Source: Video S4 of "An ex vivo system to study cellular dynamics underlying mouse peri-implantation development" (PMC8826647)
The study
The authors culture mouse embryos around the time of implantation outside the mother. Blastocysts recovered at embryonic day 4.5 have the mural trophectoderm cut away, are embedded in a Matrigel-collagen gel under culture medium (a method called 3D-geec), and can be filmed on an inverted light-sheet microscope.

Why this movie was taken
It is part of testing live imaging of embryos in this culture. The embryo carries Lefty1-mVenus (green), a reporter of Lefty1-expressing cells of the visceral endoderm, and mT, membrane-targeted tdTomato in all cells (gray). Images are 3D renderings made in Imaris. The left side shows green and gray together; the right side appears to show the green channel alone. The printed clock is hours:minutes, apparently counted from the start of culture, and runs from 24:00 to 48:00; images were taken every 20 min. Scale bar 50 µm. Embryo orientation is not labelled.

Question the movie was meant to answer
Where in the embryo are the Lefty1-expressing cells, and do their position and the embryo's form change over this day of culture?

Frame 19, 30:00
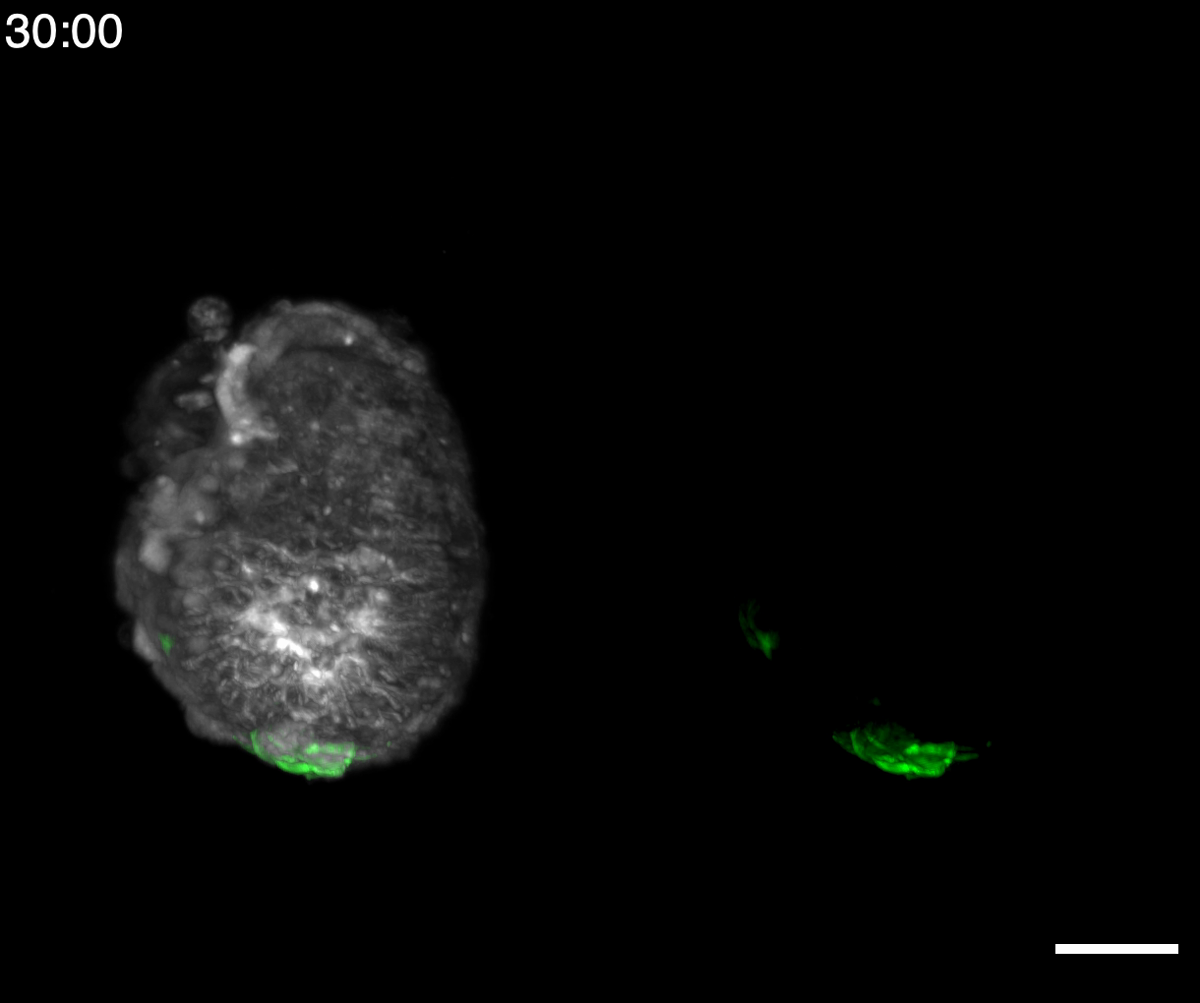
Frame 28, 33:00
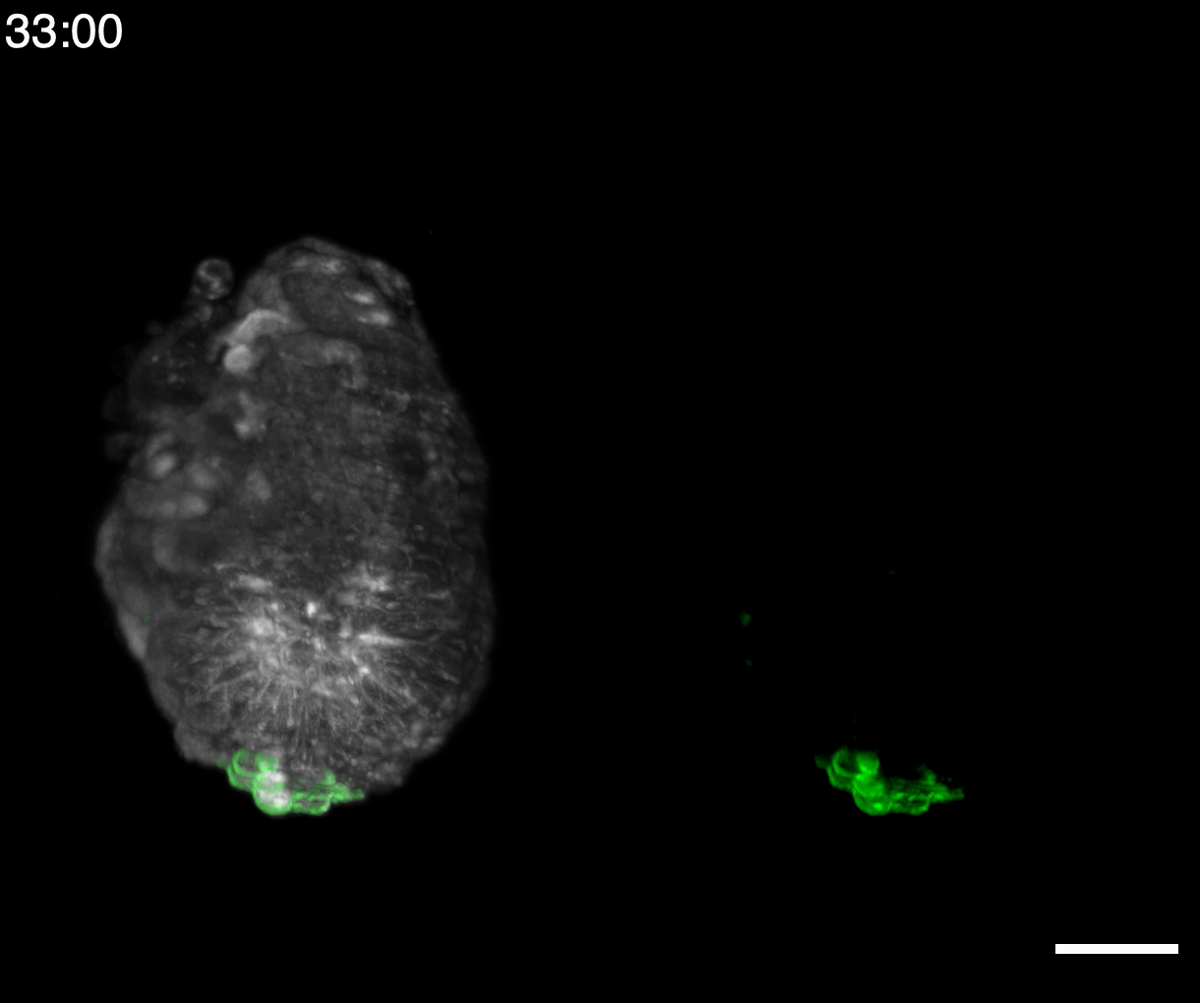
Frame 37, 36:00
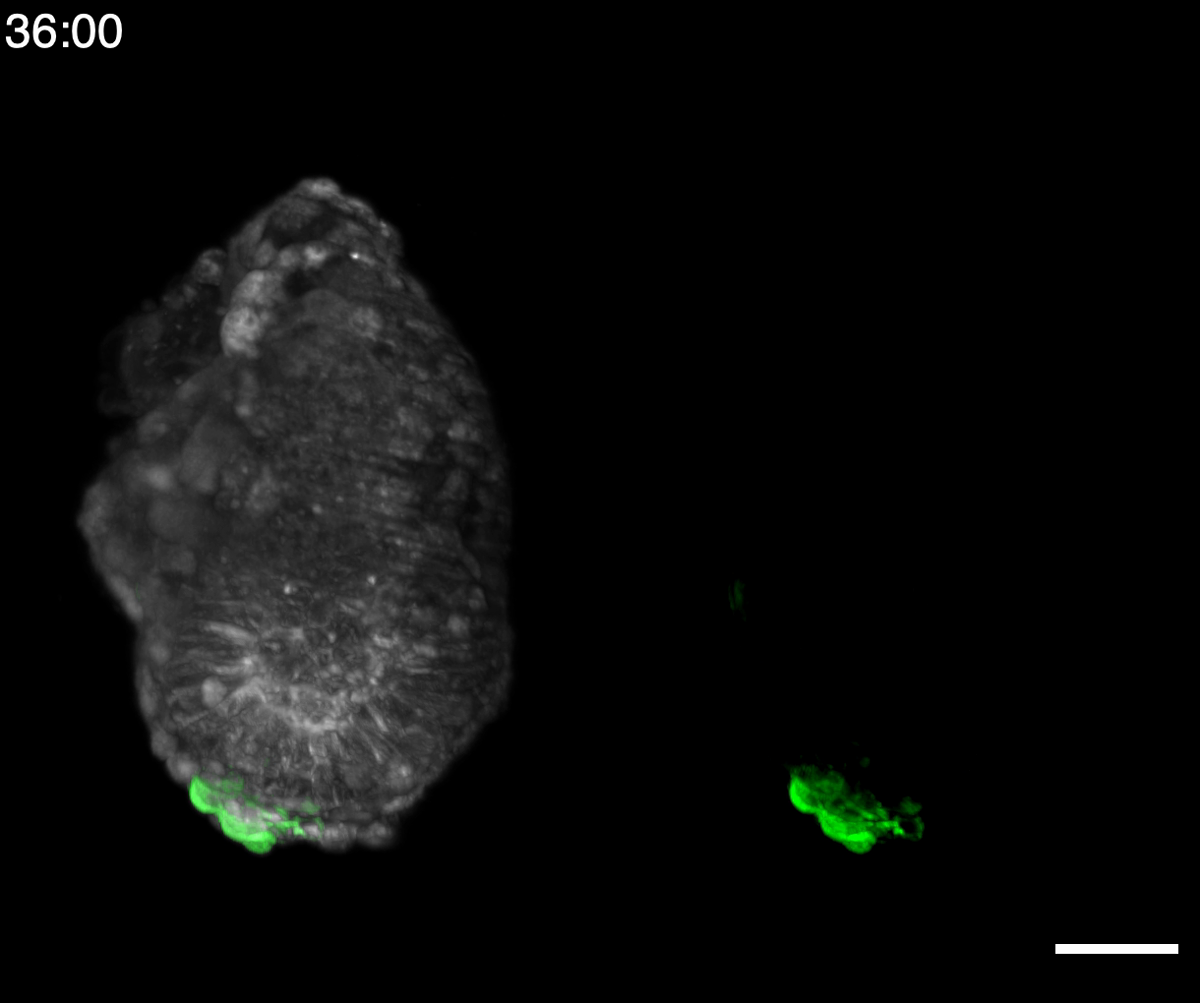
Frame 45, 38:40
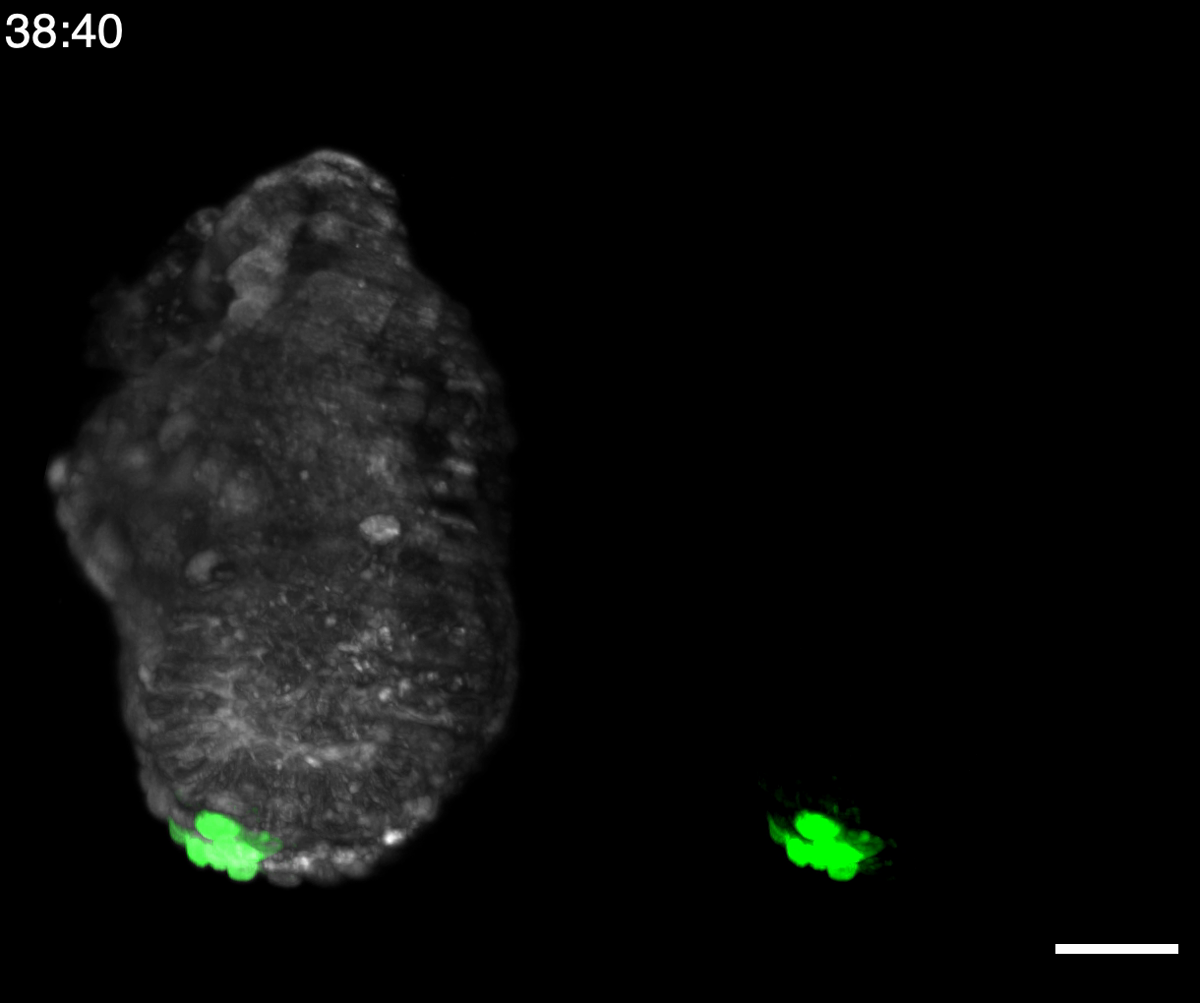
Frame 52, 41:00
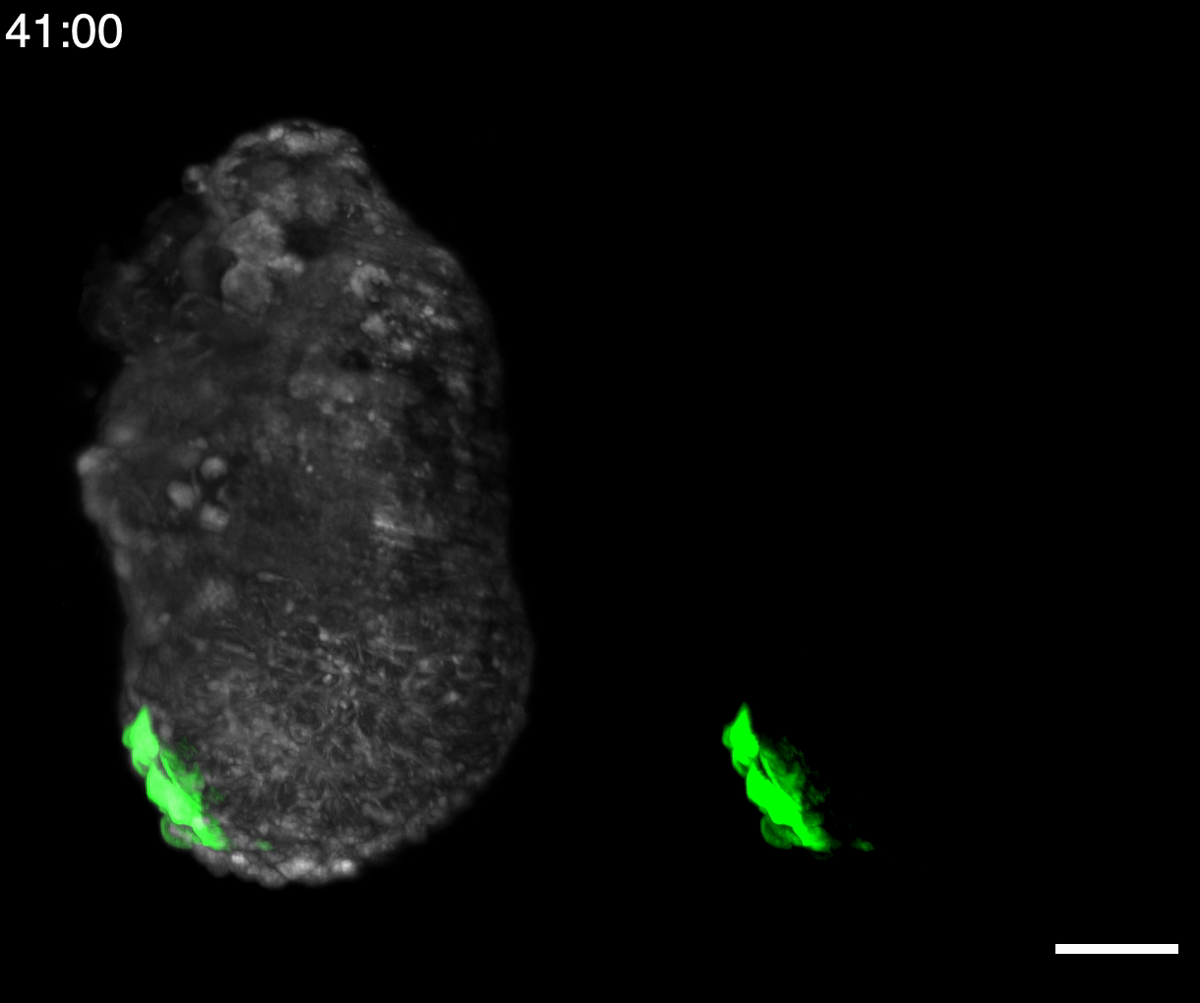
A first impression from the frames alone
Repeated swelling and sudden collapse of the proximal cap. Seen: dark blister-like spaces enlarge in the cap at 34:00-34:20 and again by 36:20. Each time they vanish within one 20 min step and the embryo shortens by 14-19 µm (earlier measurements), then regrows. Established: blastocyst cavities cycle by fluid pumping and leakage. Inference: extra-embryonic spaces at this cut end may cycle hydraulically too, so elongation combines steady tissue growth with pressure-driven swelling. Two collapses about 2 h apart hint at a refill time but do not prove periodicity.

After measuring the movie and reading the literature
The embryo's cut end swells and collapses
As one cultured mouse embryo lengthens, hollow spaces open in the outer tissue at its cut end and twice shrink or vanish just as the embryo shortens by 14-19 µm within 20 minutes, and a second embryo from the same study shows a blister inflating and collapsing at the same end.

What cannot be tested here comes first: whether the spaces hold fluid, whether cells pump it, and whether it leaks. No dye, inhibitor, 3D volume or uncut embryo is available.

The embryo lengthens from about 172 to over 385 µm in a day, but not smoothly. Five of 72 steps are sharp losses above 4 µm. The first reader listed the two largest, and the numbers hold: 13.9 µm at 34:20-34:40 and 19.3 µm at 36:20-36:40.

These two losses are local. The proximal tip falls, the distal end retracts only 2-3 µm, a debris sphere beside the cap stays nearly still, and equatorial width does not change consistently. A tilt, slip or stage jump should have carried these along. Outline area falls 4-6% when a typical step is a gain.

Before both, dark spaces lie under a thin roof of bright cells in the cap. Their area falls from 531 to 284 and from 488 to 59 µm², the two largest falls in 52 steps. The link is not general. The other three losses lack a clear emptying space; at 55->56 the dark area rises and a hole stays open. Eleven of the 52 steps lose at least 100 µm², only three with a sharp shortening. The first space began to shrink one frame before the tip fell, and a body control band also dips slightly at that drop.

The clearest support comes from a second embryo, Video S3, in optical section. A small dome on the cut end is gone between 16:00 and 16:20. Another grows to about 22 µm of enclosed dark width, enlarges further, and collapses between 19:00 and 19:20. This happens earlier in culture and does not shorten the embryo body. From 24 to 40 h that embryo elongates with no tip drop above 2.5 µm. That is 1 of 4 other independent recordings, of which two are not a fair test.

I favour filling and leaking of spaces under cells that cover the cut (about 60%). Contraction (20%) and ballooning, dividing or dying single cells (15%) remain; the Video S3 dome has a bright nucleus and then fragments at its edge. Intervals of 2-3 h show no rhythm, and pressure-driven net elongation is not shown.

The paper does not mention this in the passages read. Figure 5D samples six-hour points and misses both drops; Figures 1, 2, 4, 6 and 7 were not viewed. Inflation and collapse of the blastocoel is known; the nearest paper opened is PMC10476174. What is left as new is its occurrence at the cut end of egg-cylinder-stage embryos, in two embryos, possibly because of the cut.

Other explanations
1. Active contraction of outer trophoblast, with fluid loss secondary or absent: about 20%. For: 3 of 5 losses have no clear emptying space and at 55->56 a hole stays open; cap cells look denser at frame 39; Figure S2I notes tissue shape change after dissection, possibly by polar trophectoderm contraction. Against: visible spaces precede the 2 largest losses and outline area falls. Contraction could also trigger a leak; the movie cannot separate them.
2. Ballooning, blebbing, division or death of single cut-edge cells: about 15%. For: the mmc4 dome has one thin wall, a bright nucleus at its edge at frames 56-57 and fragments at 58-59. Against, for the main movie: spaces lie beneath several roof cells and reappear at different places.
3. Tilt, gel slip, drift or a rendering jump: about 5%. Against: the debris sphere, left flank and distal end stay nearly still and only the top narrows. A repeated frame exists (68->69) but lies outside this window.

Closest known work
PMC10476174 (opened by keyword passages) is the nearest: mouse embryos in an engineered uterus; it names inflation-collapse dynamics of the blastocoel, citing Chan et al. 2019, and includes measured volume changes in its model. Same: a cavity bounded by trophoblast that inflates and collapses. Differs: intact blastocoel, not a cut proximal cap of an egg cylinder. Left as new: sudden local collapse at the cut end at egg-cylinder stage, seen in 2 embryos.
PMC6993169 and PMC6993166 (not opened, abstracts): spontaneous collapse or contraction of human blastocysts. Differs in stage and species.
PMC8967302 (not opened, abstract): mouse blastocysts re-expand after trophectoderm biopsy. Same: cut trophoblast refills; differs: pre-implantation, no repeated cycles in the abstract.
PMC8664257 (not opened, abstract): osmotic inflation-deflation cycles in Hydra spheroids; distant system.
PMC8055050 (opened by keyword): blastocoel collapse after re-expansion in warmed bovine blastocysts.

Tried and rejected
Periodicity: the spectrum of detrended length shows mainly slow trends and no sharp peak near 2 h; intervals vary from 2 to 3 h. Global tilt or drift: rejected from flank tiles and the debris sphere.
Two scripts returned nothing: a dark-space segmentation (replaced by) and a circle fit of the mmc4 dome (replaced by).
Limits of a check: the enclosed width is threshold-sensitive (frame 54: 16.7, 4.6 or 6.3 µm); it failed at frame 58, so that size is by eye; it does not capture the smaller dome lost at 49->50, which rests on the panels and a 9 px fall of the outline top. The shoulder reference columns overlap the dome's edge (26->35 px at 58->59), so they are not a control; neighbouring nuclei look unmoved by eye.
Outline drops in mmc4 at 45-58 partly reflect whether the faint dome is included (at 57->58 the outline top falls although the dome is larger); crashes after frame 129 are segmentation failures. Main-movie frames after 67 were not used for the drop list because the tip nears the image top.

